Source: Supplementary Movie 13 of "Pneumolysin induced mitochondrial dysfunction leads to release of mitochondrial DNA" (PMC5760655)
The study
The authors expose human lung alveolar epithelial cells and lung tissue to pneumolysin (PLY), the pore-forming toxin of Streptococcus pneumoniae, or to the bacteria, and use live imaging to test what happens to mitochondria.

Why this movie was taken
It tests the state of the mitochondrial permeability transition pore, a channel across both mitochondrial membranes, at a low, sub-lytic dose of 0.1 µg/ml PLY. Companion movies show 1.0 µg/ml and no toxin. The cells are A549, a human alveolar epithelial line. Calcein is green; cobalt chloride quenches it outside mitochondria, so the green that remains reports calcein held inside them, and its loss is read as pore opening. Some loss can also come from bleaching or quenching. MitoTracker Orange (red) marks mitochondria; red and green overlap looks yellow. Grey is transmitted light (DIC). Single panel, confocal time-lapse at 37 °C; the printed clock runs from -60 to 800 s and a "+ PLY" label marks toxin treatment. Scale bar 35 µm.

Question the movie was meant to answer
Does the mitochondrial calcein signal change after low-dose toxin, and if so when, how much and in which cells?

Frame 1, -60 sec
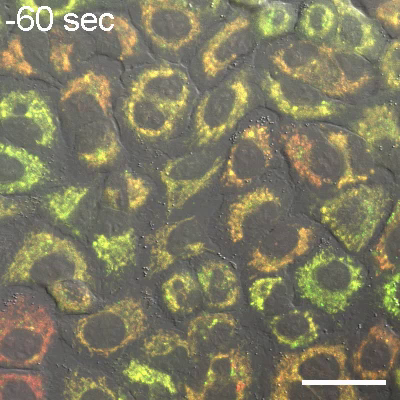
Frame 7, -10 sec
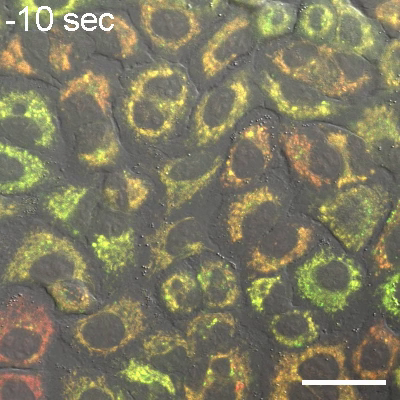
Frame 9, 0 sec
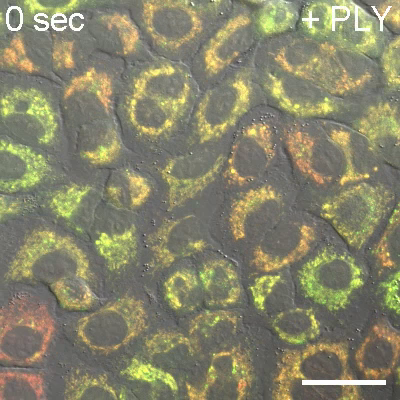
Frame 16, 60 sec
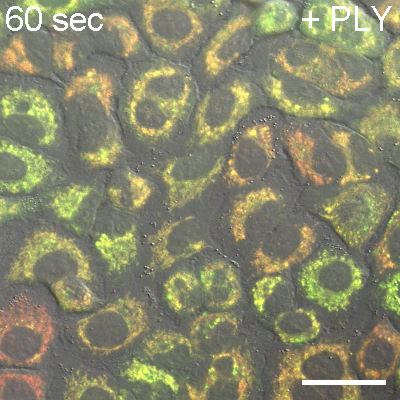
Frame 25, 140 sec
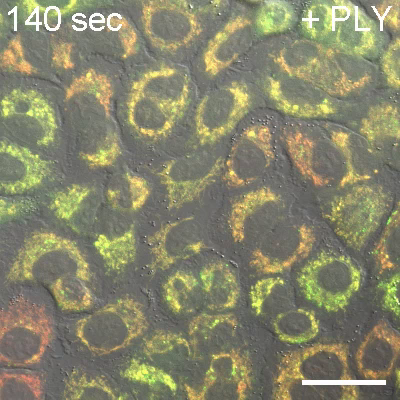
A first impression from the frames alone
A calcein pool without matching MitoTracker stays behind near the nucleus as mitochondrial calcein fades. Seen: calcein-dominated spots already exist before toxin as an arc in the polygonal cell and a few dots in the ring cell. They remain at similar places to the end, while the surrounding mitochondria become MitoTracker-dominated. In the far crescent the remaining calcein lies along the inner side. Inference: if the spots were merely mitochondria that stayed sealed, they should keep MitoTracker and be scattered. Their presence at baseline and juxtanuclear position fit lysosomes, endosomes or Golgi-associated vesicles better. The sheet mean would then overstate mitochondrial retention, especially late and in dim cells.

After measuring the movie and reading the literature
Some 'mitochondrial' dye signal ignores the toxin
In some lung cells given a low dose of pneumococcal toxin, a small patch of green signal is present before the toxin and hardly changes while the green dye in the surrounding mitochondria fades, so a small part of what the assay counts as mitochondrial may not be.

The organelle cannot be identified from this movie, and a cell-by-cell test does not show the effect everywhere: the green excess beats proportional fading in only 18 of 32 trackable cells (p=0.60). What follows is a claim about a subset of cells.

Cobalt-calcein imaging assumes that green surviving the quench lies in the mitochondrial matrix. The first reader proposed that some sits elsewhere. Before toxin, the far crescent already has a greener inner zone, the polygonal cell a green arc and the ring cell a greener sector; these persist while neighbouring mitochondria turn red. With zones fixed before toxin, I measured the green excess beyond the cell's own mitochondrial green/red ratio. It stayed roughly constant in 3 of 5 inspected cells, most clearly the crescent (14.0 to 16.6 while the ratio fell to 0.26). It fell in the lower crescent, and the polygonal cell could not be followed reliably.

Pooled over 32 cells, excess kept 0.88 and equally selected green deficit 0.58 (difference 0.11-0.50; better in 22 of 32), but only 16 kept more than three quarters. At 1.0 µg/ml the contrast is weaker: 0.24 versus 0.07, 17 of 26 cells, p=0.052, although individual patches visibly outlast lysis. Untreated cells have such patches and a mild asymmetry of the same sign (0.77 versus 0.65), so toxin does not create them and some asymmetry is methodological.

Sealed mitochondria would give an excess that grows as neighbours empty; a separate pool gives a constant. The crescent fits the latter; the ring cell leaves room for partial sealing. MitoTracker is only about 15% lower in patches, so 'without matching MitoTracker' overstates it. Excess lies nearer the nucleus than deficit in 7 of 7 hand-marked cells, weakly in the ring cell.

Best explanation: a small non-matrix pool in some cells, perhaps dye in lysosome-like vesicles. That cause is inferred. Autofluorescence is a serious rival, because the excess does not scale with calcein load; Movie 8's lack of green is weak evidence against it.

The consequence is small: typically 3% of a cell's remaining green, 16% in the crescent. Figure 3E plots only an unmasked field mean, and its 1.0 µg/ml plateau caps any resistant component near 10%. Neither the passages read nor the supplementary figure legends report the pool. The nearest paper opened states the assumption, not this exception. The source's conclusion stands; this is a modest technical caveat.

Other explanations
1. Mitochondria in the zone stay sealed or open later (about 20%). For: zone retains more green; ring-cell E rises 14.2 to 17.6. Against: sealed mitochondria should make E grow as neighbours empty; in the crescent it grew only 2.6 units, by inference about 7% of the zone's mitochondrial calcein; does not explain the excess before toxin.
2. Autofluorescence (flavin, lipofuscin, lamellar bodies), about 20%, inside the 65% for a non-matrix pool. For: E does not scale with calcein load (Spearman -0.22, p=0.12; 0.02 in Movie 12). Against: Movie 8 shows no green (99.9th percentile G-B 2-3), weak because dye differs and display settings may differ.
3. Ordinary patchiness: mitochondria with low MitoTracker and normal calcein (about 10%). For: most cells taken singly do not separate from it (18 of 32). Against: such calcein should fade with a; pooled excess 0.88, deficit 0.58, a 0.64.
4. Display, compression or selection effects (about 5%): saturation negligible, selection frames not reused for retention, but Movie 14's mild asymmetry suggests a small contribution.
5. Cytosolic unquenched calcein: hazy cytosol in some Movie 14 cells; compact patches are not this.

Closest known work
Nearest opened: PMC10582583 states the assay assumption that calcein-AM enters all compartments and cobalt quenches all but the matrix; same assay, but other cells and injury, and no residual pool in the passages read. PMC5487341 (opened): cobalt carried into mitochondria by an ionophore gives false calcein loss; same assay, opposite error. PMC4879635 (opened): cobalt-calcein in fibroblasts, warns about loading toxicity; no vesicular residue in passages read. PMC9460511 and PMC11567147 (opened): calcein as a cytosolic iron probe alongside lysosomal iron; no cobalt-resistant vesicles in passages read. From memory only, calcein-AM labelling of lysosomes/endosomes is an older known caveat; I could not verify it in the open papers searched. Left as new: only a measurement, in a subset of A549 cells, of a small green pool that resists pneumolysin.

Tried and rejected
Simple local-ratio spots followed by total green: no difference from rings (0.60 vs 0.61), and in Movie 14 they picked dim areas. In Movie 12 the same test gave 0.13 vs 0.09, p=0.22. End-selected spots rise in every movie including no toxin (6.5 to 12.3), a selection bias, not used. Point-like maxima: excess kept 0.82 at low dose but also 0.70 without toxin, so most decline is alignment or selection loss. Dense-flow alignment fails after lysis in Movie 12, so local alignment and a trackability cut were used. Per-cell proportional-fading test: not significant, 18 of 32. Strictly nucleus-facing in every cell: weak in the ring cell. Material bias of the field mean: typically only 3% of remaining signal.

